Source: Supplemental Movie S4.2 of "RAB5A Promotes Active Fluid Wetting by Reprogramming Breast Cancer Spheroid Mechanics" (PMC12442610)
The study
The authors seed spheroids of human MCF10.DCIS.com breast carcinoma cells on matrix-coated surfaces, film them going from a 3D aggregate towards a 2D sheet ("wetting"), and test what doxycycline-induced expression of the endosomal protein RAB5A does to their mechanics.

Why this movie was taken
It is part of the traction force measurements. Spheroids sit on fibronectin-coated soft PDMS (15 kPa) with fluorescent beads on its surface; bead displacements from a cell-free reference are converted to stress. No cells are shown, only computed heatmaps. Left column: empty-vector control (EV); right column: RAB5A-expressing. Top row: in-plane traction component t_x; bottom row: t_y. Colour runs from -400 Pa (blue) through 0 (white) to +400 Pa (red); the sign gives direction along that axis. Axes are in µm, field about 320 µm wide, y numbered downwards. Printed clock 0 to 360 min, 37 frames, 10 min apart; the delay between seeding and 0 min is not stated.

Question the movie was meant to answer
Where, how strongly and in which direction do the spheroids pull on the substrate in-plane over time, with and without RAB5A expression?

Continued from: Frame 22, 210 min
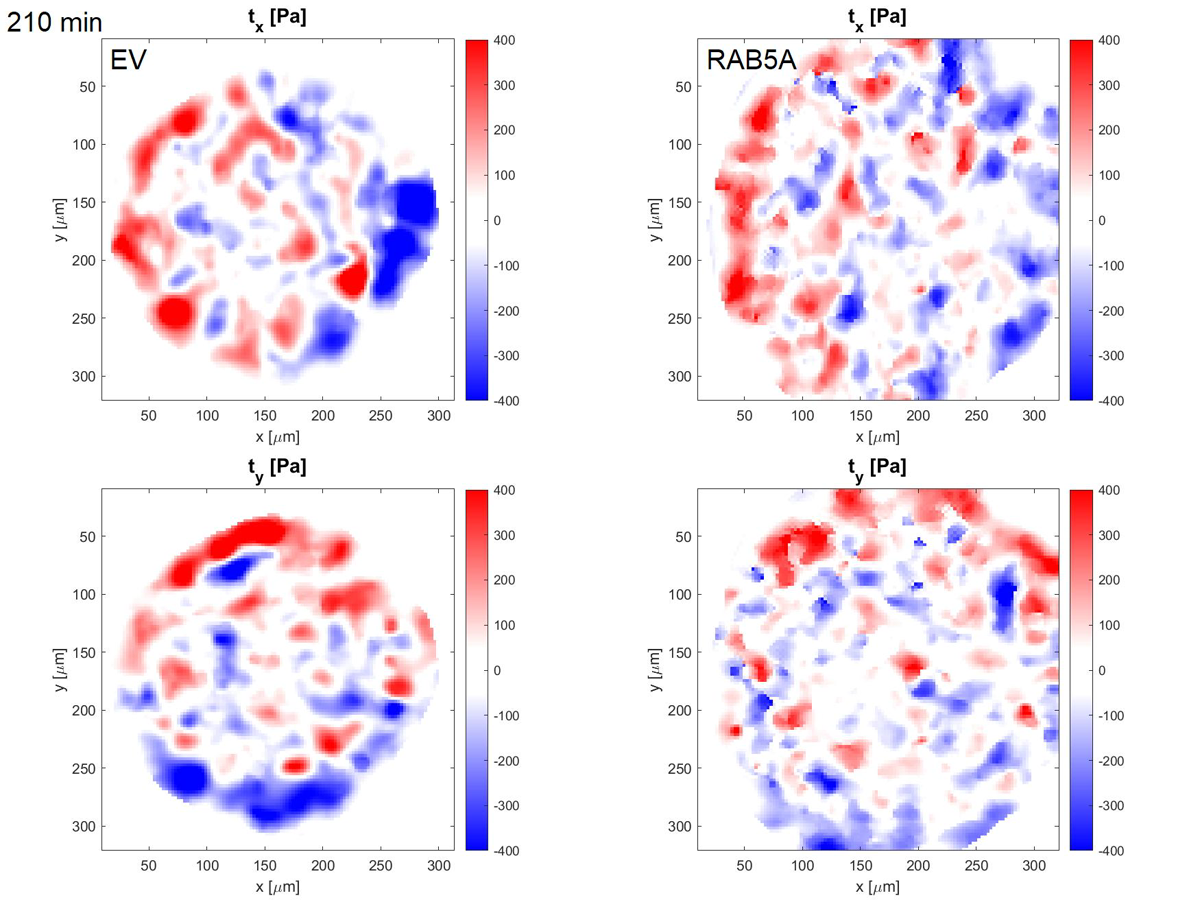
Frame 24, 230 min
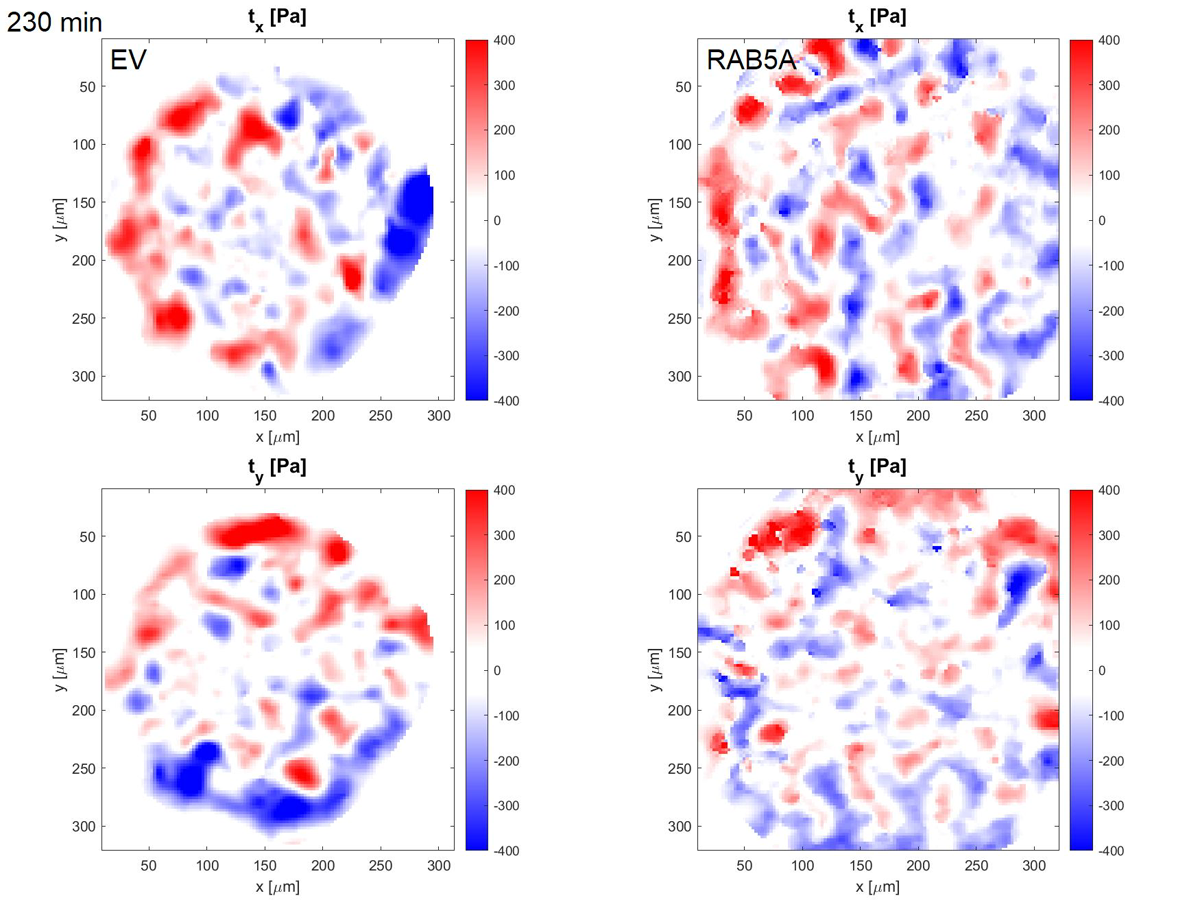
The RAB5A spheroid keeps advancing, and its cells mostly balance forces against near neighbours. The visible flank moves out about another 10 µm with its thin inward-pulling t_x band, which weakens further as the map touches the field limit on this side too, so spreading can no longer be measured. Inside, t_x organizes into elongated patches of alternating sign, roughly 30–40 µm apart toward the pole opposite the cap. These strengthen by about a quarter while stress across the whole interior stays level, so load moves between cell groups rather than rising overall. They keep their places from 220 to 230 min about as well as the control's interior does, which fits cells contracting between adhesions a few cell lengths apart and lasting tens of minutes. Opposing t_y persists behind one cap shoulder and develops behind the other, whose jagged texture makes its exact stress unreliable.

The control barely spreads, and its flank opposite the strong one now meets the field limit. Its strong flank briefly fuses, then shows two foci again, while the opposing patches inside that flank and behind one t_y rim shrink. A new opposing t_x pair forms farther inside, and t_y at one pole joins into a continuous rim band: tension is redistributed without rapid spreading.

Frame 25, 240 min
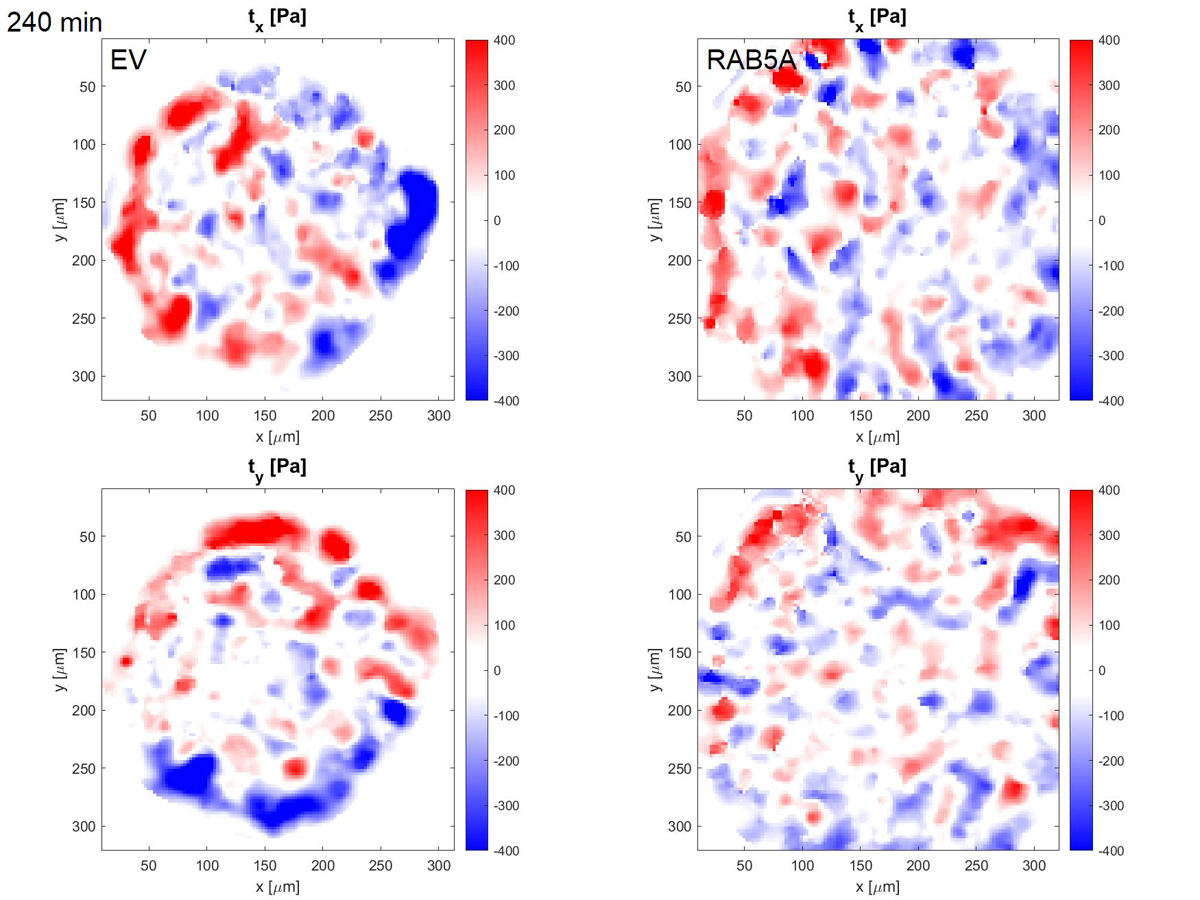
The RAB5A spheroid's edge cells now share their load along a longer stretch of margin. At one cap shoulder, the compact block of t_y thins into an arc following the edge, while the opposing pull behind it weakens, consistent with newer adhesions taking over from inner ones. The adjoining t_x band narrows, weakens and moves about 10 µm outward. The other shoulder and its opposing t_y patch persist. Inside, the alternating t_x patches, both centrally and toward the pole opposite the cap, largely keep their places for another 10 min, supporting local contraction sustained over about 20 min. Field limits prevent a spreading estimate.

The control hardly expands. Its strong flank fuses again, and the opposite t_x rim becomes more continuous, while the inner opposing patch weakens and disperses. The continuous t_y band at one pole, noted at 230 min, splits into two sites. A new t_y pair pulls together just inside the strong flank, so cells probably redistribute tension among nearby adhesions without much spreading.

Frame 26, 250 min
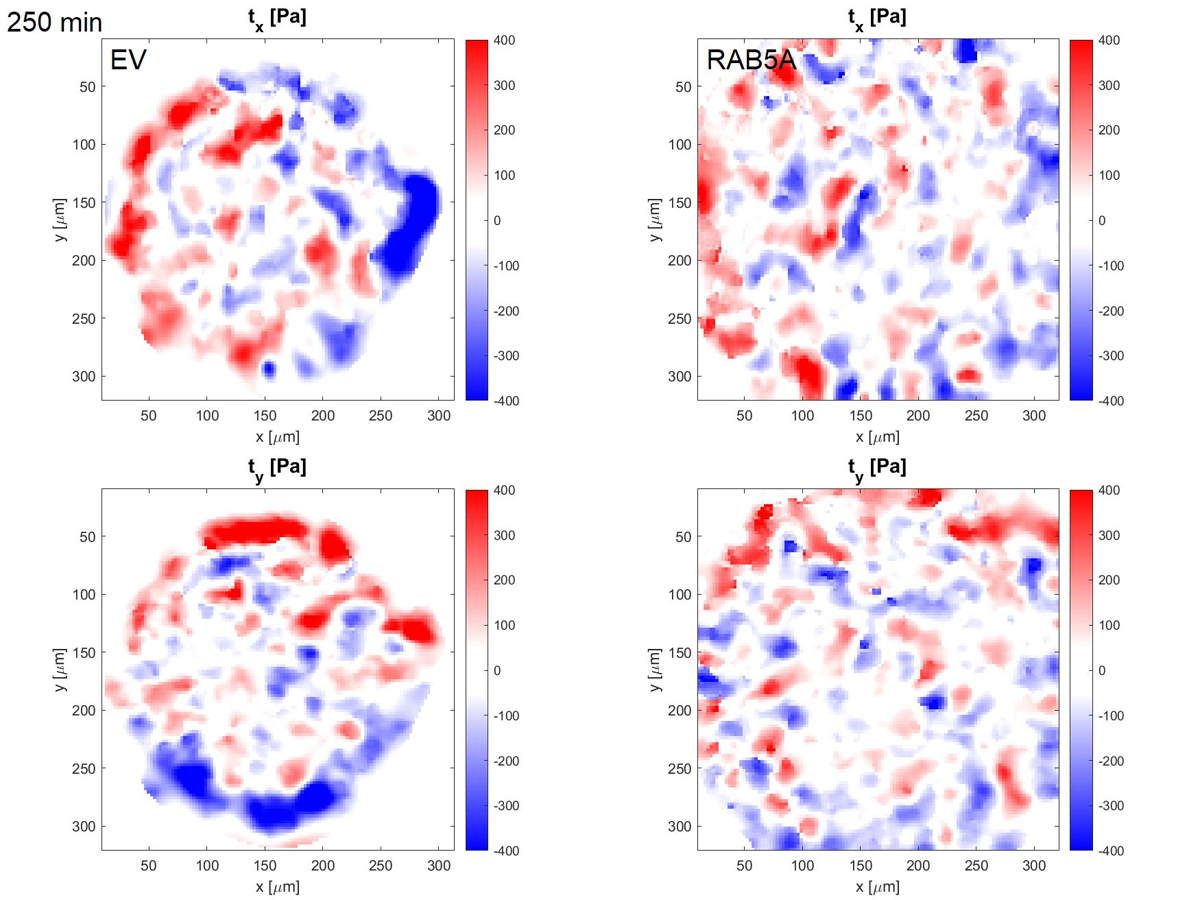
The RAB5A spheroid's edge cells keep shifting their grip outward, while cells deeper inside continue pulling against near neighbours. The visible flank's t_x band moves about 10 µm to the field limit and loses strength along much of its length. At one cap shoulder, the t_y arc noted at 240 min breaks into segments and a second branch forms behind it, with opposing pull farther in. The other shoulder's band lengthens as its opposing patch shrinks. Centrally, two positive t_x patches join and face a strengthened negative strip about 30 µm away, probably a few cells contracting between adhesions. Near the pole opposite the cap, one strong t_x pair persists, but a neighbouring elongated patch fragments, so only some of these sites last.

The control barely spreads. Its strong flank stays fused, while the opposite rim loses a strong t_x focus. The t_y pair inside the strong flank disappears and was therefore transient; nearby edge pulls consolidate into one site at the display limit, consistent with load shifting between adhesions.

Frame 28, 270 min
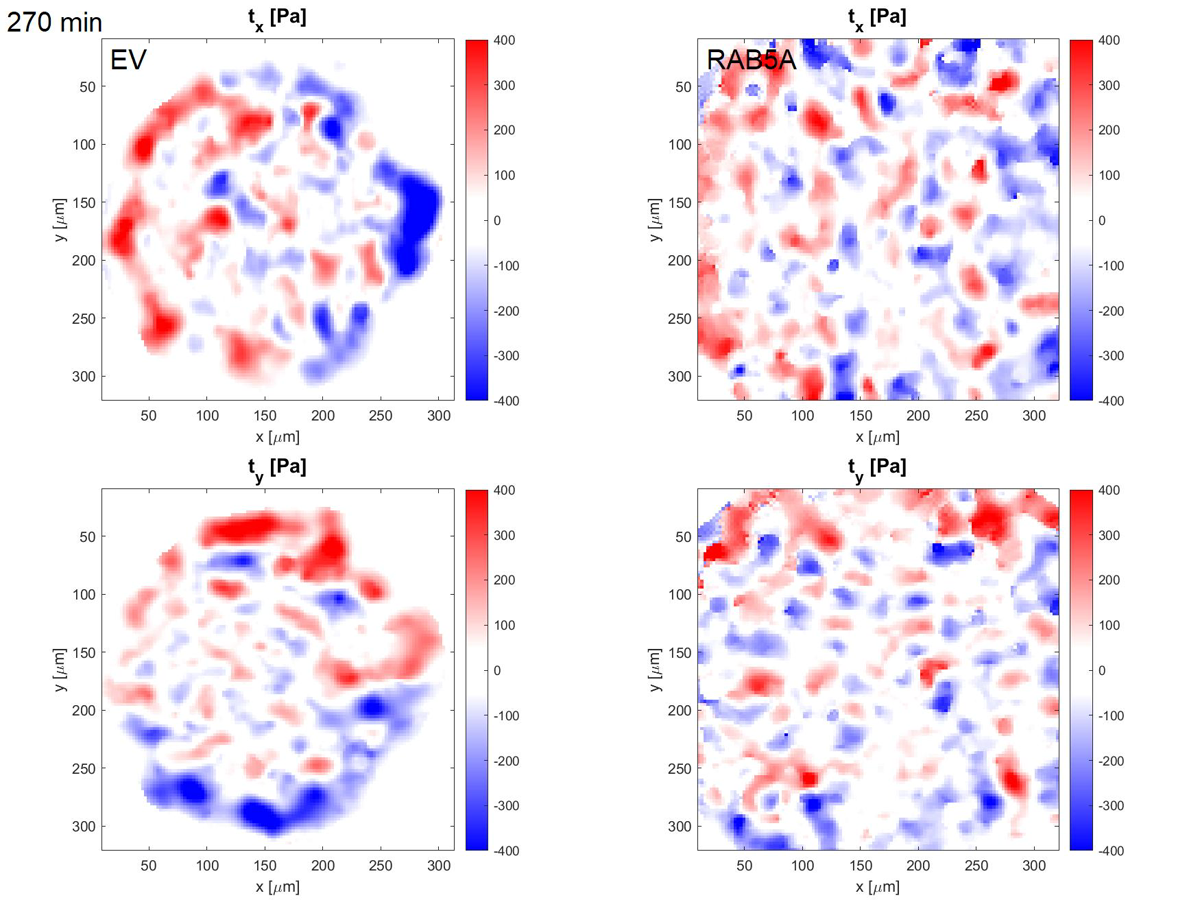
The RAB5A spheroid's interior now carries many small, opposing pulls, only some of which last. The central t_x pair from 250 min weakens and disperses by 270 min, but two other pairs persist: a t_y pair near the middle and a t_x pair near the pole opposite the cap, each about 30–35 µm apart and pulling inward on itself. Cells there probably contract between adhesions that survive at least 20 min while their neighbours reshuffle. At the visible cap shoulder, strong t_y shifts outward by 260 min and then shrinks, as if older grips are released behind the edge. The other shoulder compacts into a focus with a jagged opposing patch, whose stress is uncertain.

The control hardly spreads, and its strong flank keeps pulling near the display limit in t_x. The t_y site there, which I described as consolidating, was brief: it fades into a weaker arc. Load thus shifts direction within a lasting adhesive region. Elsewhere a t_x rim site strengthens and stays strong, while t_y weakens at one pole.

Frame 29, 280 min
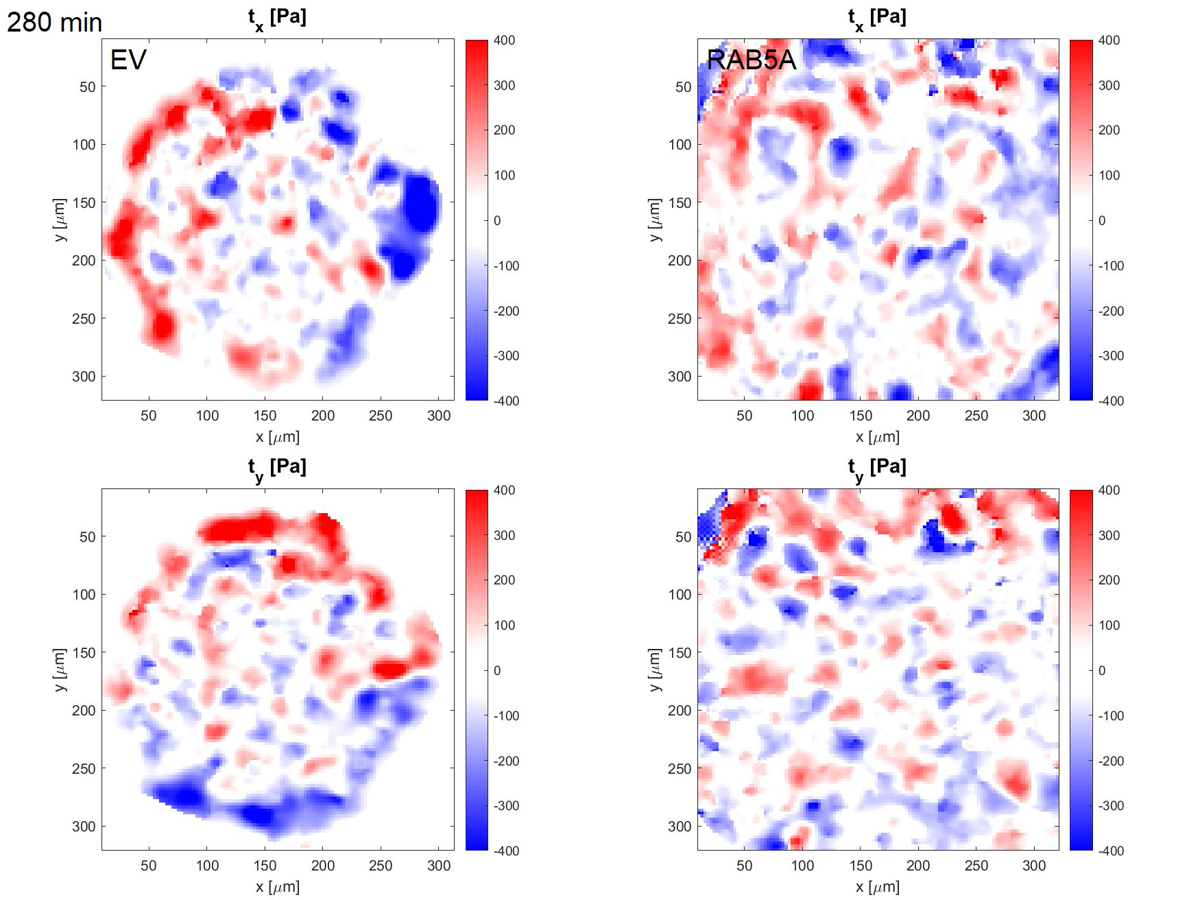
The RAB5A spheroid's interior cells release some of their stronger local pulls while still contracting over short distances. The central t_y pair I noted at 270 min shrinks and weakens, as do several t_y foci near the pole opposite the cap. The t_x pair near that pole still pulls together, although its negative side fades. Behind one part of the cap margin, small t_y patches of alternating sign strengthen, probably a few cells contracting between newly loaded adhesions. The broad t_y block at one shoulder breaks up, leaving a smaller focus, but its jagged partner and the checkerboard at the other shoulder are probably reconstruction errors, so those stresses are unreliable.

The control hardly spreads. Its strong flank separates again into two t_x foci, while t_y there compacts into a site near the display limit and opposes pull about 25–30 µm away. The t_y rim at one pole and the t_x rim opposite the flank become more continuous, so load is again shared differently among lasting edge adhesions.

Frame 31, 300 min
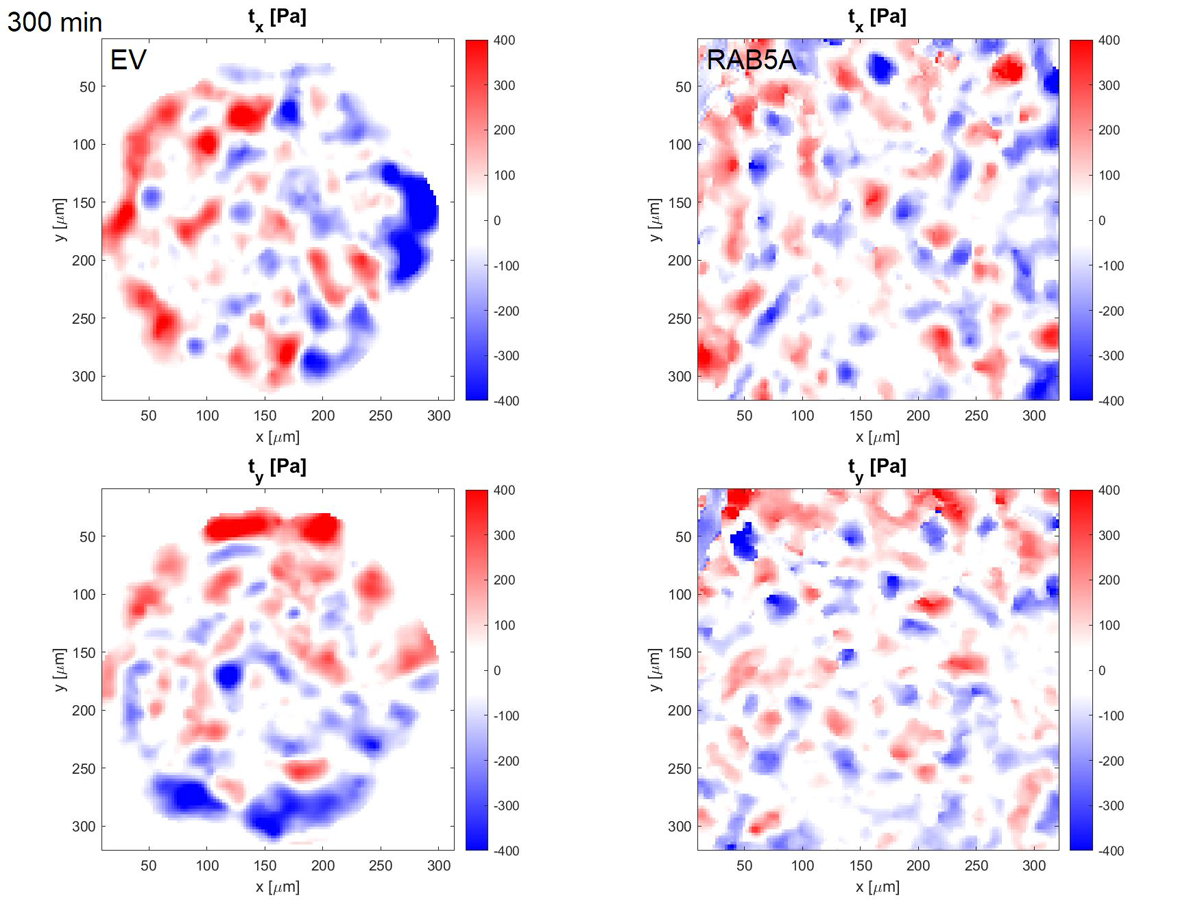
The RAB5A spheroid's cells increasingly pull over short distances rather than along broad bands. Near the visible cap shoulder, the wide inward-pulling t_x band and its inner arc, still joined at 290 min, break into small foci by 300 min, some facing opposite pull 20–30 µm away. Farther in, a t_x pair becomes distinct and another keeps its place for 20 min, probably as small cell groups contract between adhesions. The t_x pair near the pole opposite the cap, still pulling together at 280 min, disperses by 290, so even longer-lived sites turn over. Jagged shoulder stresses remain unreliable.

The control hardly spreads, but its interior now also bears stronger opposing pulls. Its flank fuses into one t_x band while the t_y site there fades, and the opposite t_x rim opens a gap. Behind one t_y rim, opposing pull builds over 20 min; nearby, a compact t_x pair forms about 30 µm apart. Some rim load is therefore balanced locally here too, so short-range balancing alone does not distinguish RAB5A expression.

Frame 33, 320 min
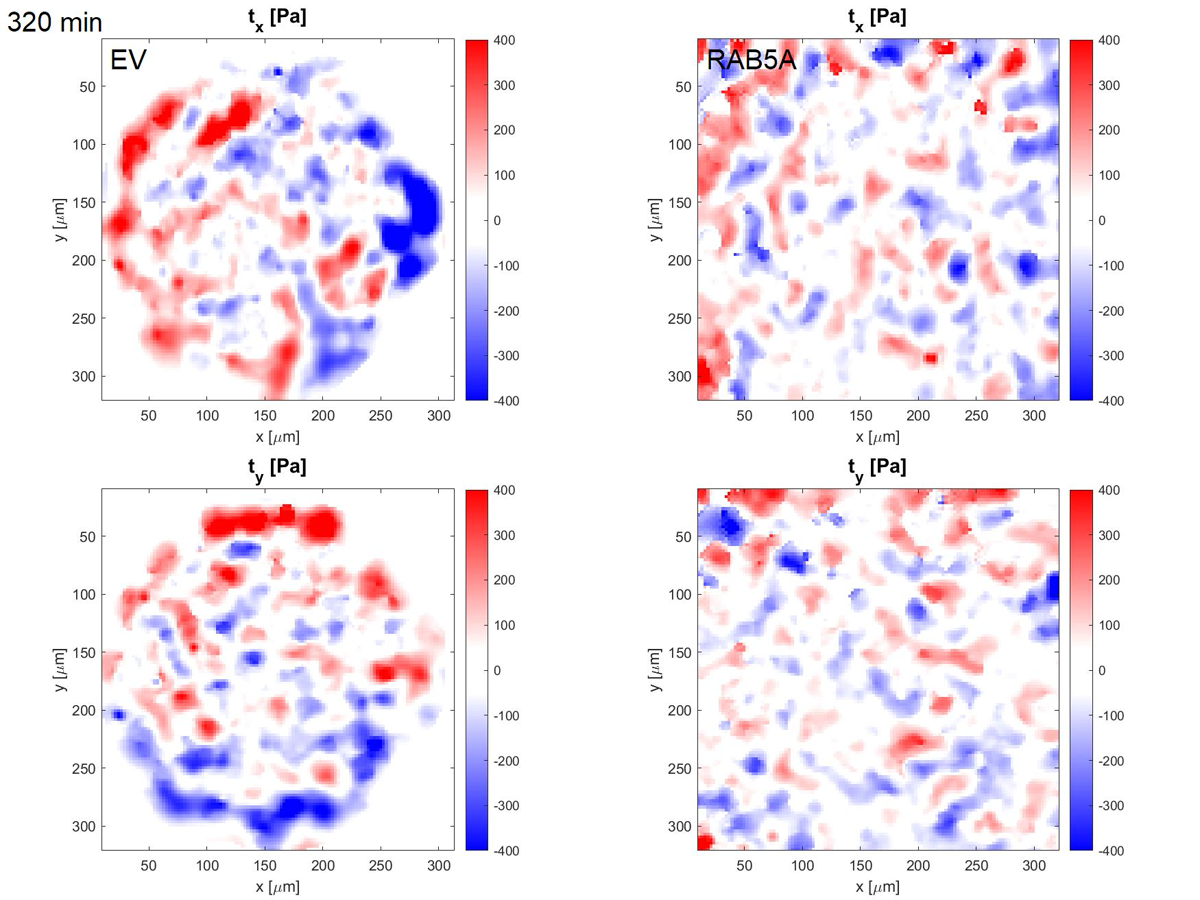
The RAB5A spheroid's cells relax many of their stronger local pulls while keeping the fine, short-range pattern. By 320 min the interior t_x pair behind the visible cap shoulder disperses, several negative t_y foci near the cap fade, and the cap's inward t_y retreats largely to the field limit, as if its loaded edge has moved out of view. One t_x pair toward the opposite pole, 20–25 µm apart, stays together for 20 min, and a t_x focus near the flank strengthens, so some adhesions probably persist while their neighbours turn over. Jagged corner and shoulder stresses remain unreliable.

The control hardly spreads and its strong flank stays at the display limit, but its cells share rim load more evenly elsewhere. Two t_y sites at one pole join into a thinner, continuous arc, and the opposing patch behind them shrinks. The compact t_x pair nearby spreads into weaker bands, so the local balancing noted at 300 min was partly transient. The opposite t_y rim also becomes continuous.

